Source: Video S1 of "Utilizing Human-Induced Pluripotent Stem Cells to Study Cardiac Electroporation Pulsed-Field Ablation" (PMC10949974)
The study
The authors grow cardiomyocytes derived from healthy-control human induced pluripotent stem cells as flat circular sheets (about 0.5–1.5 cm across), apply pulsed electric fields through two needle electrodes, and use optical mapping to study electrical activity before and after.

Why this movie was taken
It is the baseline recording of a sheet, before any pulsed field. The matching figure shows a sheet loaded with the voltage-sensitive dye FluoVolt and electrically stimulated at one point; the pacing site is not marked here. In that figure white means depolarized; the movie's colour scale is not stated, but brighter, whiter colour probably means more depolarized. The single panel shows the sheet as a disc on black. Blebbistatin was present to suppress contraction. The camera recorded at 260 frames/s; playback speed, clock and scale bar are not given. The modelled field of view is 2 × 2 cm.

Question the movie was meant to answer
How does electrical activity behave across an untreated sheet, in space and time?

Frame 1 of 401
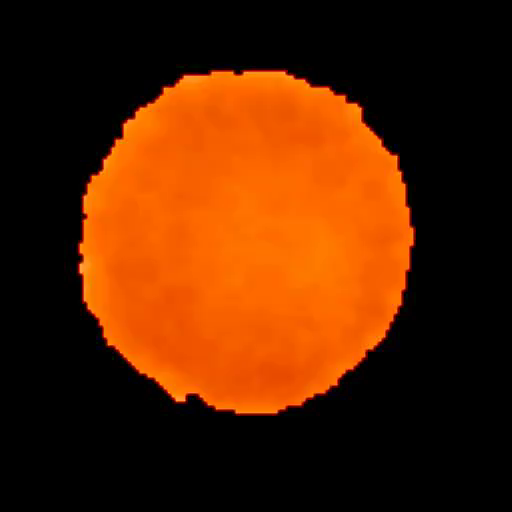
This sheet is a single layer-like tissue of human iPSC-derived cardiomyocytes, each bounded by an excitable membrane and normally joined to its neighbours by gap junctions. In such cells, sodium current drives a fast upstroke, L-type calcium current sustains the plateau, and potassium currents restore the resting potential. Current passing through the junctions brings the next cells to threshold, so one paced site can excite the whole sheet as a travelling wave, and the refractory cells behind it keep the wave from turning back. FluoVolt in the membranes reports this voltage, while blebbistatin blocks myosin so that the cells can fire without contracting. The recording asks whether the untreated sheet conducts as one continuous tissue, the reference for any damage done later by pulsed fields.

At this moment the cells are close to electrically uniform: the FluoVolt signal sits at an intermediate level nearly everywhere, with no steep boundary that would mark an advancing wavefront. The sheet is probably either between beats or partway through repolarization, and one frame without a voltage calibration cannot separate these. The faint mottling and slightly brighter rim may reflect noise, uneven dye or edge processing as easily as real voltage differences.

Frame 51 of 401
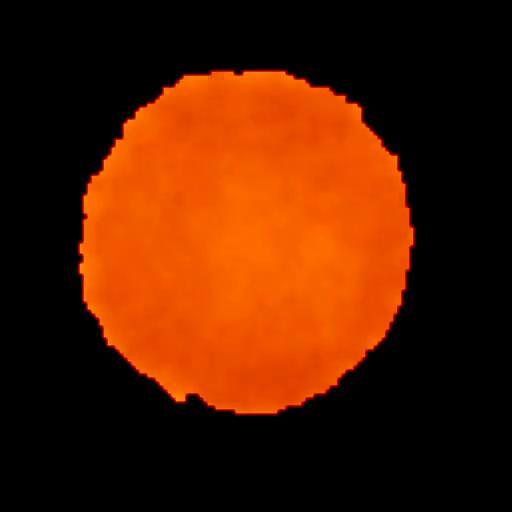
The sheet fired and conducted one complete action potential. A small patch midway along one edge depolarized first, at about frame 11, and within a few frames its front bulged inward. Excitation then crossed as a broad, continuous front, reaching the opposite side about 18 frames later, and the FluoVolt signal is now low again everywhere. Cells just ahead of the front stayed near baseline while those at it brightened steeply, as expected when gap-junction current brings neighbours to threshold and sodium channels open. Behind the bright peak the signal declined more gradually, and the first-activated side recovered while the far side was still awaiting excitation. Repolarization therefore swept across in the same order, probably through potassium currents, and no re-entry appeared. The front ran ahead along part of the rim, so conduction was not perfectly uniform, perhaps from local differences in coupling or cell alignment.

The front straightened as it left the patch, which fits a small source at or just outside that edge. The similar level now makes "between beats" the likelier reading of the opening frame. Unknown frame timing prevents firm velocity or duration estimates.

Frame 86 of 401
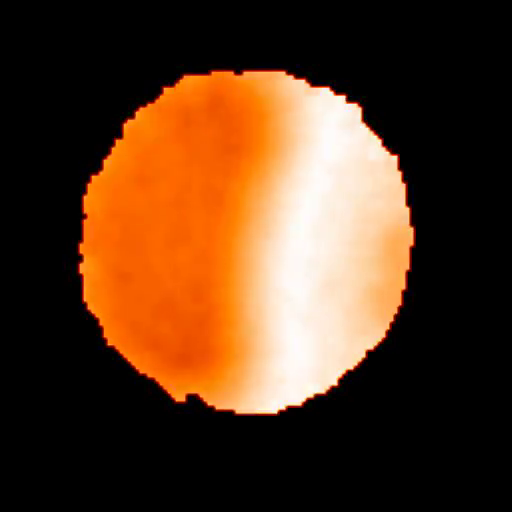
The sheet rested, then fired again. From frame 51 through 75 the cells held a low, nearly even FluoVolt signal, with no clear slow rise toward threshold, supporting the "between beats" reading. A patch at the same edge began to depolarize at frame 76, 65 frames after the first beat's patch, and by frame 80 its front bulged inward, so both beats probably began at one small source at or just outside that edge. Point pacing would do this, but so could spontaneous firing, which iPSC-derived cardiomyocytes often show.

The wave now spans the sheet from rim to rim and has excited about half of it. Its front has flattened as the source became more distant, as expected when each cell recruits its neighbours through gap junctions. The upper part trails, and the lower rim again leads slightly, suggesting uneven coupling, alignment or geometry. Cells at the starting edge have already lost about half of their signal, so they are well into repolarization, while those ahead remain near rest. No gap or block interrupts the front.

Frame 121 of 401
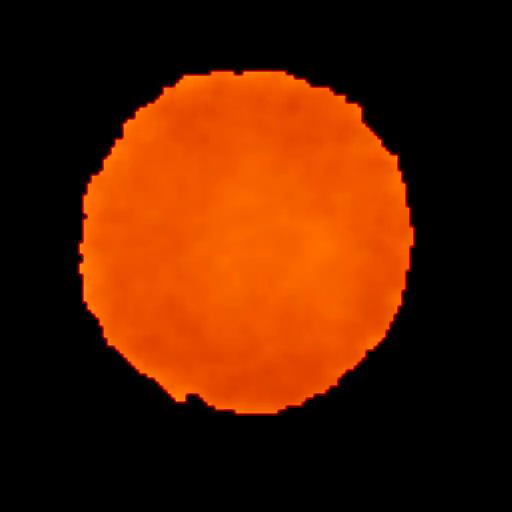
The second beat ran to completion and ended at the far edge, where the wave had no resting cells left to excite. Just before that, cells along both the upper and lower rims had depolarized ahead of a last pocket of resting cells beside the far edge. The wave then invaded that pocket from several sides, without block. Faster conduction along the rims could explain this, through cell alignment or tissue thickness, although edge smoothing could exaggerate it.

Recovery again followed activation: the lower rim dimmed before the far edge, the last area to fire and the last to stay depolarized. No wave returned, consistent with refractory cells behind the front. The sheet has since held a low, nearly even FluoVolt signal with no new focus.

If every camera frame were shown, local depolarization would last only about 50 ms, much shorter than is typical for iPSC-derived cardiomyocytes, so the movie probably skips frames.

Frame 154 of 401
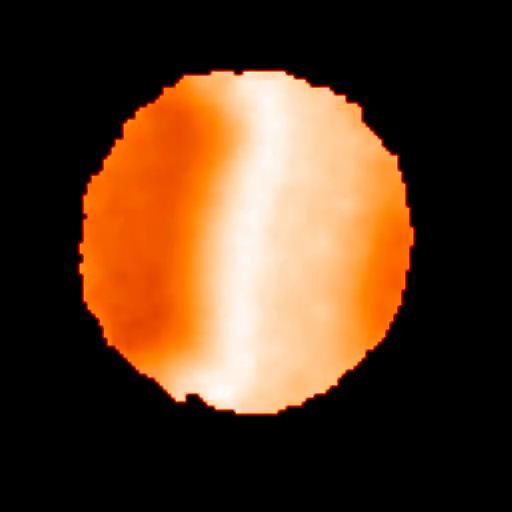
The sheet rested again, with no visible drift toward threshold, then fired a third beat whose patch appeared at the same edge at frame 141. The second appeared at 76, so they lie 65 frames apart, the same interval as between the first two. The recording rate of 260 frames/s makes 65 frames exactly 1 s if every fourth frame is shown, 0.5 s if every second, or 0.25 s if all are, the round intervals a stimulator would be set to. With the lower rim again leading and the upper interior trailing, this suggests a stable source and fixed tissue properties. Pacing fits best, but a regular spontaneous focus remains possible.

The front has passed mid-sheet, reaching about 60% of the way across, while cells at the starting patch are already back near baseline, so the excited band is shorter than the sheet. Within it, a narrow FluoVolt peak lies just behind the front, followed by a broad, dimmer, gently sloping zone, probably the upstroke peak and then a calcium-supported plateau. Recovery starts where activation did.

Those first cells stayed depolarized for only about 11 frames, roughly a sixth of the cycle. At a guessed 1 Hz rate that would be about 170 ms, plausible for these cells.

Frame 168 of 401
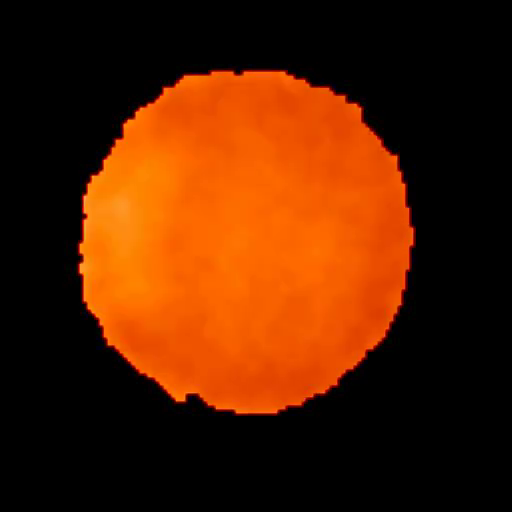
The third beat has ended the way the second did. Around frame 159 the wave closed on a last pocket of resting cells at the middle of the far edge, from the interior and from both rims. It fired them by about frame 160 to 163, with no block and no returning wave. These cells brightened steeply and then fell almost straight from their peak, without the gently sloping plateau seen across the interior.

Repolarization swept the sheet slightly faster than activation, taking about 16 frames against 18. It gained time only late in the path: cells just inside the starting edge stayed depolarized longer than the starting cells themselves, the interior held nearly the same duration, and the far cells were mostly recovered some 9 frames after firing. In coupled cardiac tissue, action potentials can shorten along the activation path, and models find that boundaries and colliding waves shorten them further (PMC3792354). Both could act here, as recovered neighbours upstream pull the last cells down. Intrinsic differences in potassium current, or smoothing at the edge, could also contribute.

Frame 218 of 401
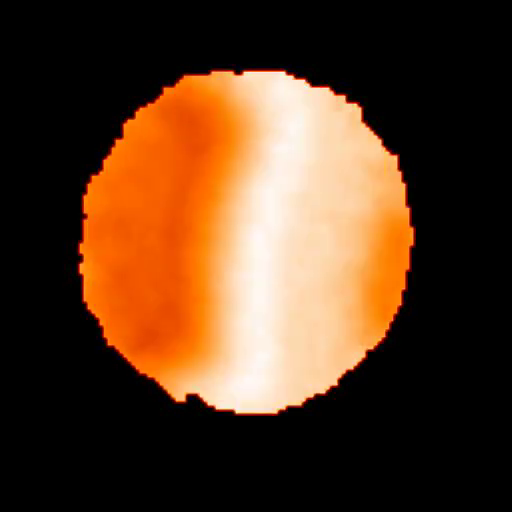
The sheet recovered completely, rested, and is now conducting a fourth beat from the same edge. The last-activated cells returned to baseline by about frame 176, and the FluoVolt signal then stayed low and even through frame 201 without a convincing rise toward threshold. The new patch appeared at frame 206, again 65 frames after the last, so the rhythm still favours pacing over a spontaneous focus.

The front crossed about two-fifths of the sheet in the last eight frames. If pacing were 1 Hz and the field 2 cm, both assumptions, that would be near 4 cm/s, or about 8 cm/s at 2 Hz. Other human stem-cell-derived ventricular sheets conducted at about 6 to 8 cm/s (PMC8685904), so either is plausible for cells whose sodium current and coupling are often weak. The lower rim leads and the upper interior trails again, so this reflects fixed tissue properties.

The starting cells are already repolarizing, while a peak followed by a plateau-like zone fills the middle. Each wave thus meets tissue with time to recover its sodium channels, which probably explains the beat-to-beat uniformity.

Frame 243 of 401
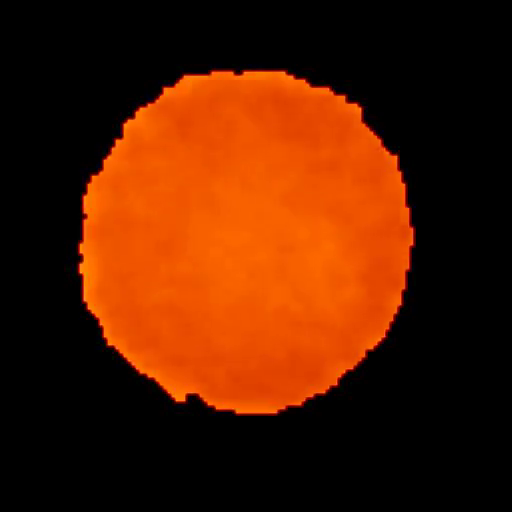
The fourth beat has finished and the sheet is back at rest, so its cells are again ready for the next stimulus. By frame 222 only a pocket at the middle of the far edge remained unexcited, with depolarized cells along both rims curling toward it, and by frame 226 it had fired. This repeats how beats two and three ended, pointing to a fixed conduction pattern.

Repolarization followed as a fairly straight boundary, reaching mid-sheet by frame 226 and leaving only the far-edge cells depolarized at 231. Both rims recovered before the neighbouring interior, partly from their earlier activation and partly because their action potentials are shorter. Past mid-sheet this boundary moved faster than the activation front had, about 6 frames against 8 over the same distance, supporting modest action potential shortening late in the path.

After the fast drop, the signal fell to about frame 236, rose together across the sheet to 240 and fell again by 244. Such synchronous change is flicker rather than conducted recovery, so any slow repolarization tail cannot be separated from it in this beat. No wave returned and no ectopic focus appeared.

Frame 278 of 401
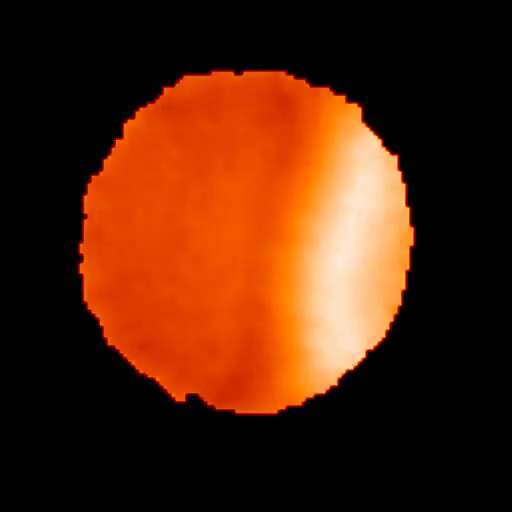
The sheet completed its rest and is now conducting a fifth beat from the same edge. The cells showed no sustained rise toward threshold through frame 266, and a small patch began to depolarize at 271. The cycle is still 65 frames with no detectable drift, which again favours pacing, though a very regular spontaneous focus is not excluded.

From that patch, excitation crossed about a third of the sheet by frame 278, at much the same pace as before, so sodium-channel availability and coupling are probably stable. The lower front leads again. The starting cells have already dropped from their FluoVolt peak to an intermediate level, consistent with early repolarization into a plateau.

Resting cells everywhere look darker than before the beat, most of all at the far side, which the front is still far from reaching. Coupling acts only locally and would depolarize cells slightly, so this is probably whole-sheet flicker, filtering or scaling rather than hyperpolarization.

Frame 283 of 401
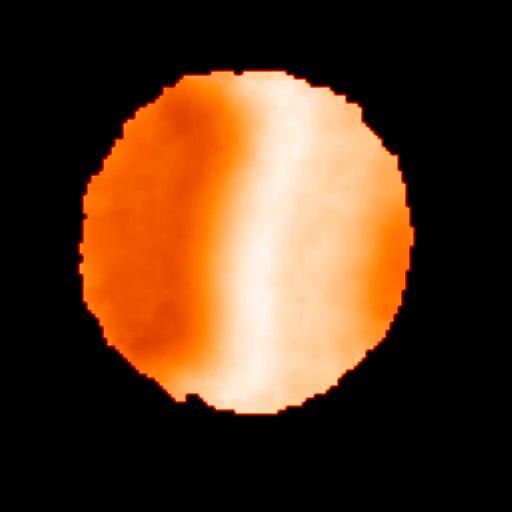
The fifth beat has passed mid-sheet at a steady pace, its front gaining about 5% of the sheet's width per frame without pause or block. This suggests that depolarized cells keep supplying enough gap-junction current to bring their neighbours to threshold. Behind the narrow FluoVolt peak, cells hold a dimmer, gently sloping level, as on a plateau. Meanwhile the starting patch has fallen most of the way to resting level, about 11 frames after firing, much as in beat three.

The rims' lead has grown. The lower rim now hooks well ahead of the interior, and the upper rim leads a smaller lag. Geometry probably helps: past the widest part the rim curves inward, so edge cells have fewer resting neighbours to charge. Cell alignment or edge smoothing could add to it.

A faint dark band travels just ahead of the front while resting cells everywhere brighten slightly; coupling spreads only locally, so this supports filtering or scaling over hyperpolarization.

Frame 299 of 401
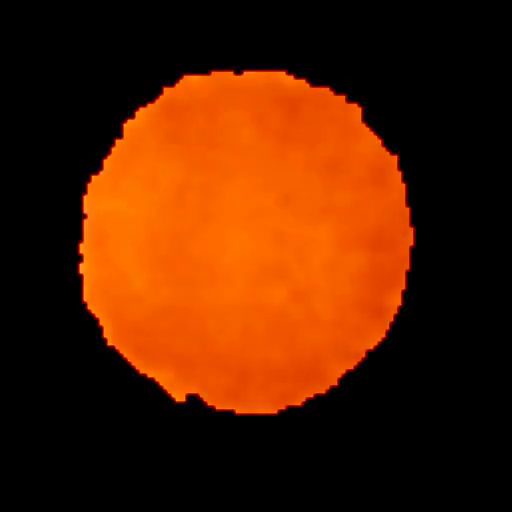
The fifth beat has ended and the sheet is almost back at rest. The rims' lead closed the wave around a last pocket of resting cells at the middle of the far edge, which was still unexcited at frame 288 and had fired by 291, without block.

Those cells then fell steadily from their FluoVolt peak and were near baseline by 299, some 9 frames after firing. Interior cells took about 12 to 13 frames and the starting edge about 12, so action potentials did not shorten near the start; they shortened over roughly the last quarter of the path. There the recovery boundary caught up, crossing from mid-sheet to near the far edge in about 6 frames where activation had taken 8.

The starting edge and both rims, which recovered earliest, are now slightly dimmer than the interior and far side. That order suggests a slow repolarization tail, perhaps as potassium currents finish restoring rest; filtering or a fixed baseline difference could mimic it. No wave returned, as expected when just-excited cells remain refractory.

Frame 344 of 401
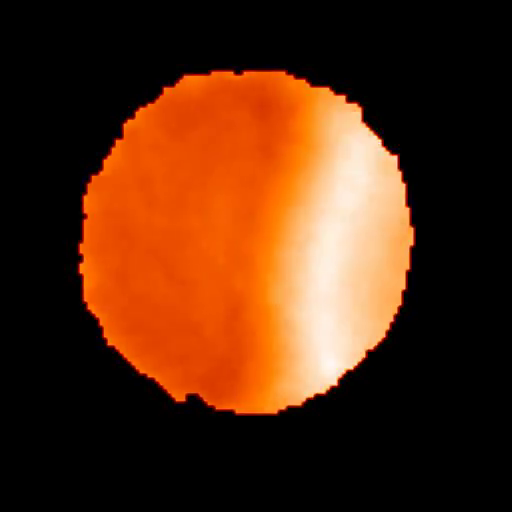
The sheet finished recovering, rested, and is now conducting a sixth beat from the same edge. No cells led a rise during the rest: FluoVolt brightened across the whole sheet at frame 307 and fell by 314, too synchronously for a conducted depolarization, so this was probably baseline flicker. The starting edge stayed slightly dim through rest, so its dimness, which I read at frame 299 as part of a repolarization tail, is probably partly a fixed baseline difference.

A small patch began to depolarize at frame 336, keeping the cycle at 65 frames and again favouring pacing. Its wave has crossed almost two-fifths of the sheet by 344, the lower front leading and the starting cells already below their peak, so coupling and excitability appear stable.

The rise from rest to peak spans almost a fifth of the sheet. Local current spread in cardiac tissue usually covers about a millimetre or less, so smoothing has probably broadened a sharper sodium-driven upstroke.

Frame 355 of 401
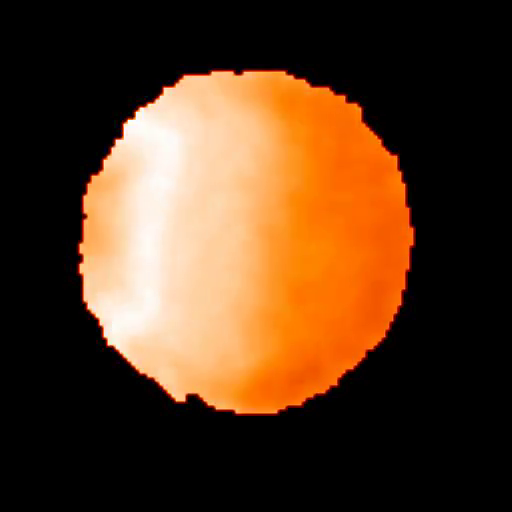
The sixth beat is ending as the earlier ones did: the wave has closed from three sides on the last resting cells at the middle of the far edge. The lower rim hooked ahead by frame 348 and the upper rim soon after. The pocket was still unexcited at 353, but by 355 its cells are partway up toward their FluoVolt peak, almost together. They probably receive gap-junction current from several sides and have few resting neighbours left to charge, so they reach threshold quickly.

Behind the front, the starting edge was half recovered by about 345 and repolarization has reached mid-sheet. From just inside that edge to mid-sheet, this boundary moved at much the same pace as activation, roughly 5% of the sheet's width per frame, so the excited band did not visibly narrow; this interval adds no support for action potential shortening. The recovered cells remain brighter than resting cells were at 344, through unfinished repolarization or flicker. No block or returning wave appears.

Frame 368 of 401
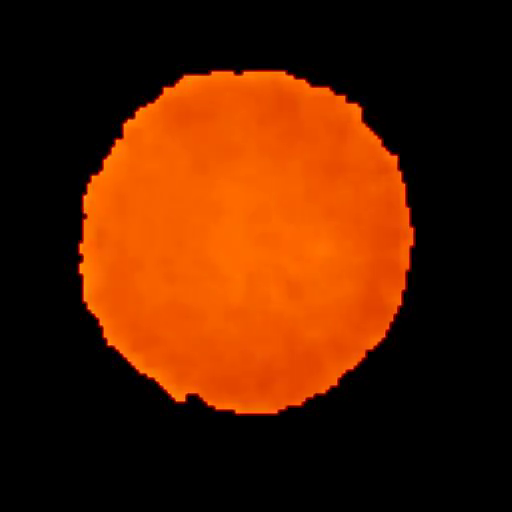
The sixth beat has run its course and the sheet is back at rest. The last pocket at the middle of the far edge reached its FluoVolt peak by frame 357, without block, and the wave ended there for lack of resting cells.

Those cells did not hold the gently sloping plateau seen mid-sheet: their signal fell steadily through frames 359 and 361 and was near baseline by 364, some 8 to 10 frames after firing. Both rims recovered ahead of them. The recovery boundary kept a pace of about 5 to 6% of the sheet's width per frame until 361, then covered the remaining quarter or so by about 364. So this beat does support action potential shortening, mainly near the end of the path. Recovered neighbours probably draw repolarizing current through gap junctions, adding to the cells' own potassium currents, though local channel differences could contribute.

The small dimming since 364 is within flicker. No returning wave or new focus appears.

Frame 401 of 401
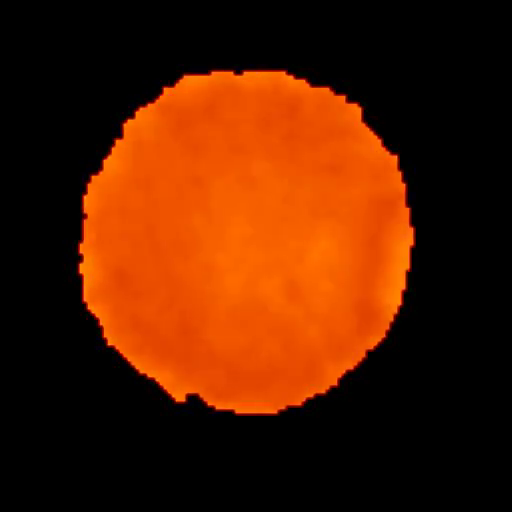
The sheet completed another rest and its starting edge is just beginning a seventh beat. A narrow strip of cells along that edge brightened at frames 400 to 401, still well below the FluoVolt peak, so these cells are probably early in their upstroke. The strip appears 65 frames after the last one, as in all six intervals of the recording, again favouring pacing. The dark band just inside the strip resembles the one ahead of earlier fronts, probably filtering.

During rest, the far side dimmed toward the level of the starting edge but stayed slightly brighter than it to the end. The part of the difference that faded could be a slow repolarization tail, though filtering could mimic it; the part that remained fits the fixed baseline difference suggested at frame 344. The whole-sheet dip near 390 reversed by 395, so it was flicker.

Across six completed beats, this untreated sheet conducted as one coupled tissue, with a repeatable path, complete recovery and no visible block or re-entry.

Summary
The cardiomyocytes in this sheet work as one excitable tissue. Known physiology supplies the mechanism: sodium current fires each cell, gap-junction current brings its neighbours to threshold, calcium current sustains a plateau and potassium currents restore rest. FluoVolt shows the resulting voltage wave. The sheet completed six beats. Each began as a small patch midway along the same edge, at frames 11, 76, 141, 206, 271 and 336, and a seventh was starting at 401, a cycle of 65 frames without drift. Each wave crossed in about 18 frames, roughly 5% of the sheet's width per frame, and ended when both rims and the interior closed on a last resting pocket at the far edge. Interior cells showed a brief peak, then a dimmer, gently sloping, plateau-like level, and stayed depolarized for about 12 to 13 frames. Recovery followed the order of activation, and the sheet rested before the next beat. Frame numbers are the only clock, so times in seconds are unknown.

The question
An untreated sheet behaves as a continuous conductor: excitation enters at one edge, crosses without visible block, and recovers in the same order with no re-entry or second focus. Frames 154 and 344 show the travelling front, 159–163 and 353–357 its closure at the far edge, and 243 the resting state. Regular onsets and a repeated path show stability in time. Pacing is very likely: at 260 frames/s, 65 frames is a round interval of 0.25, 0.5 or 1 s if every, every second or every fourth frame is shown, and a second recording from the study, of a sheet with a silent centre, repeats at the same 65 frames. If the field is 2 cm, 1 Hz gives about 4 cm/s and 2 Hz about 8 cm/s; other human stem-cell-derived sheets conduct at about 6 to 8 cm/s (PMC8685904). The movie answers the question clearly for pattern but only conditionally in numbers, because playback timing and scale are not given. One untreated sheet says nothing about variation between sheets.

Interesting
First, the rims conduct ahead of the upper interior, and the front hooks inward at the far edge. This could reflect cell alignment, tissue thickness, coupling or simply the disc's geometry. I am confident of the pattern but not its cause, because edge smoothing may exaggerate it. Pacing from other sites, then staining connexin 43 and actin, would separate these.

Second, cells at the far edge stay depolarized for about 10 frames, against 12 to 13 in the interior and about 12 at the starting edge. The lateral rims are short too, at about 11. So a boundary effect is superimposed on a modest shortening along the path, concentrated near its end. Models find that boundaries and colliding waves shorten action potentials (PMC3792354), and edge smoothing could mimic part of it. Confidence is moderate. Reversing the pacing direction should reverse the start-to-end part but leave the rim part if coupling and boundaries cause them.

Third, the cells show no convincing rise toward threshold between beats, although spontaneous firing is common in iPSC-derived cardiomyocytes. Pacing may override slower automaticity, or these cells may be fairly quiescent. Confidence is low, because flicker and filtering could hide a slow rise. Stopping pacing while recording with microelectrodes would test this.

